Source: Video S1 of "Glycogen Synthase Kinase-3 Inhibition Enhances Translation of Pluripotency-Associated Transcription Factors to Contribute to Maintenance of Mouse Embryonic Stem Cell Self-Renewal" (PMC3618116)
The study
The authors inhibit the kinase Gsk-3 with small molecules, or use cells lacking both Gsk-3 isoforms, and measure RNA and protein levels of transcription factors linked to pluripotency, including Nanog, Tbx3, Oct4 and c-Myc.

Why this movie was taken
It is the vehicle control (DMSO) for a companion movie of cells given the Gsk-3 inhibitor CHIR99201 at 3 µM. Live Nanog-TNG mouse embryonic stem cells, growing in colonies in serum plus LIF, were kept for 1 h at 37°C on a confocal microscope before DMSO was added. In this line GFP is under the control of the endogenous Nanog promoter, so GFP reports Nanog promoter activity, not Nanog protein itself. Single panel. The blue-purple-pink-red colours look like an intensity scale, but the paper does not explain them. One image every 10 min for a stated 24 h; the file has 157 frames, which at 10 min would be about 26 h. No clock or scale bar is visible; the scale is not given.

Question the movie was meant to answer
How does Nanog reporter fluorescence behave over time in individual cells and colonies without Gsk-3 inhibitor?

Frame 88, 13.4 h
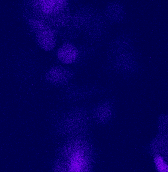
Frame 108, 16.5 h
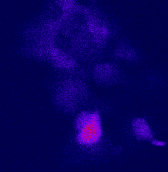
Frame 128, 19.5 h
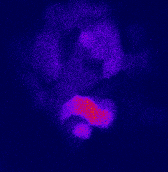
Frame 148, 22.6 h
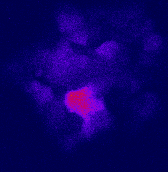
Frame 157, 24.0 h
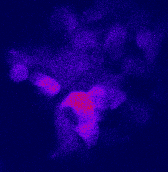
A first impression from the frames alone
A thin GFP strand joins a bright round cell to a much dimmer small body. Frames: at 17.1 h one of the two bright bodies is linked by a narrow, beaded strand to a third, small and far dimmer body outside the pair. A faint streak remains near there at 17.7 h and a small separate body lies nearby at 18.5 h, though identity is uncertain. My notes described the bright pair but not this strand. Known: a late division bridge, a retraction fibre, a trailing process or a membrane nanotube can all look like this. Inference: if it is a division bridge, the partners hold strikingly unequal signal, unlike the equal sharing in the clear divisions here; a process or shed fragment from the bright cell is at least as likely, and focal height could exaggerate the contrast.

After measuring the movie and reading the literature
Thin strand between cells just after division
A thin glowing thread seen in one frame between a bright and a dim stem-cell body is probably the ordinary leftover link of a cell division, but which two bodies are sisters, and whether the thread is truly continuous, cannot be settled from this movie.

What cannot be tested comes first: the movie has one plane, no nuclear, membrane or midbody marker, and one image per 10 min. Sisterhood, continuity and cause are therefore inferred for this single event.

Mouse embryonic stem cells round up, divide and spread again, and sisters can stay joined by a thin cytoplasmic bridge. In 1 of 157 frames (112) a narrow strand runs between a bright body and a dim one. It is 3.5-5.9 px wide and stands 17-25 levels over background. It beats 321 chance paths through dark background, but a stricter comparison is less generous: summed blur of the two bodies would give 23.0 where 28.5 is seen. Its narrow shape, and the tapering tail on the same body in frame 113, are the better evidence.

Earlier frames add what stills missed. In frames 109-111 two round, mitotic-looking cells lie side by side, a bright one and a dim one. The dim one is where the strand later appears and vanishes in that frame.

The two kinds of evidence on parentage disagree. Position says the linked bodies are daughters of the dim cell: their midpoint is 6.7 px from it, inside the range of five clear divisions (1.3-11.4 px), while the two bright bodies' midpoint is 22.3 px from the bright cell, outside all five. Brightness says the opposite: the bright body is 1.73 times its supposed mother (all five: 0.84-1.45), the sister ratio would be 2.18 (all five: 1.13-2.02), and the two bright bodies would fit the bright cell well. Focus can explain part of this: the dim mother was still brightening, and in one clear division the sister ratio went from 0.81 to 1.14 within one frame. That focus explains all of it is untested.

Strands are not the rule here. One of five clear divisions shows one above blur (frames 123-124); another (frame 98) has a tail and a trace by eye that fails the test. The inhibitor movie has one (frames 14-15), between cells not shown to be sisters. So it occurs in both conditions, which is all that can be said about treatment.

The passages and figures of the source paper that were opened do not mention or mark it. Long-lived, GFP-passing bridges between mouse ES sisters are published (PMC7594744).

Verdict: a real single-frame link. A division bridge (about 50%) or a trailing process (about 35%) are both ordinary; overlap is about 10%. Unequal inheritance and a link between non-sisters have no adequate support. A z-stack each minute with a midbody marker would decide.

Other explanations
(a) Retraction fibre or trailing process of the bright body, whose mother was the bright round cell, reaching or passing the dim body: about 35%. For: all three brightness measures and the tapering tail on that body in frame 113. Against: 22.3 px midpoint jump in 10 min, and no visible sister for the dim body. (b) Chance overlap or blur of two nearby bodies in one plane: about 10%. For: only about 5 levels above the blur prediction, one frame. Against: narrow profile and the tail that follows. (c) Nanotube between unrelated cells: about 3%; no positive evidence, short, gone in 10-20 min. (d) Truly unequal sharing of GFP or a shed fragment: about 2%. For: 2.18 exceeds 5 of 5 clear sister pairs. Against: the dim body is small and soft-edged, and one pair (frames 122-123) changed from 0.81 to 1.14 in one frame. (e) Splice or saturation: not supported, maximum 155 of 255, no jump in frame differences.

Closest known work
Nearest: PMC7594744 (passages opened): naive mouse ES sisters keep tubulin bridges for 8.2 ± 3.8 h (HeLa 1.5 ± 0.5 h) and exchange cytoplasmic GFP through them. Same: cell type and cytoplasmic GFP link after division. Differs: markers and bleaching there; here one plane, serum plus LIF, Nanog reporter, sisterhood unproved, unequal brightness. PMC5833898 (passages opened): sisters differ less in Nanog-GFP than non-sisters in maintenance medium. PMC6997949 (passages opened): review of nanotubes, cytonemes and bridges, including protrusions formed by dividing cells. Left as new: nothing established; only the unproved possibility of a link between non-sisters.

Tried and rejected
Division-axis test: round cells have axis ratios 1.05-1.27, too round to decide. Weakest-link test for sisterhood: the gap between the two bright bodies scores 31 against 28 for the strand, but blur alone predicts 47.8 there, so no bridge is shown. Signal conservation: too loose, 0.61-1.70. Tracking the dim body after frame 113: lost. My earlier statements that strands are "common" and that conservation spans "about 0.7-1.7" are withdrawn.

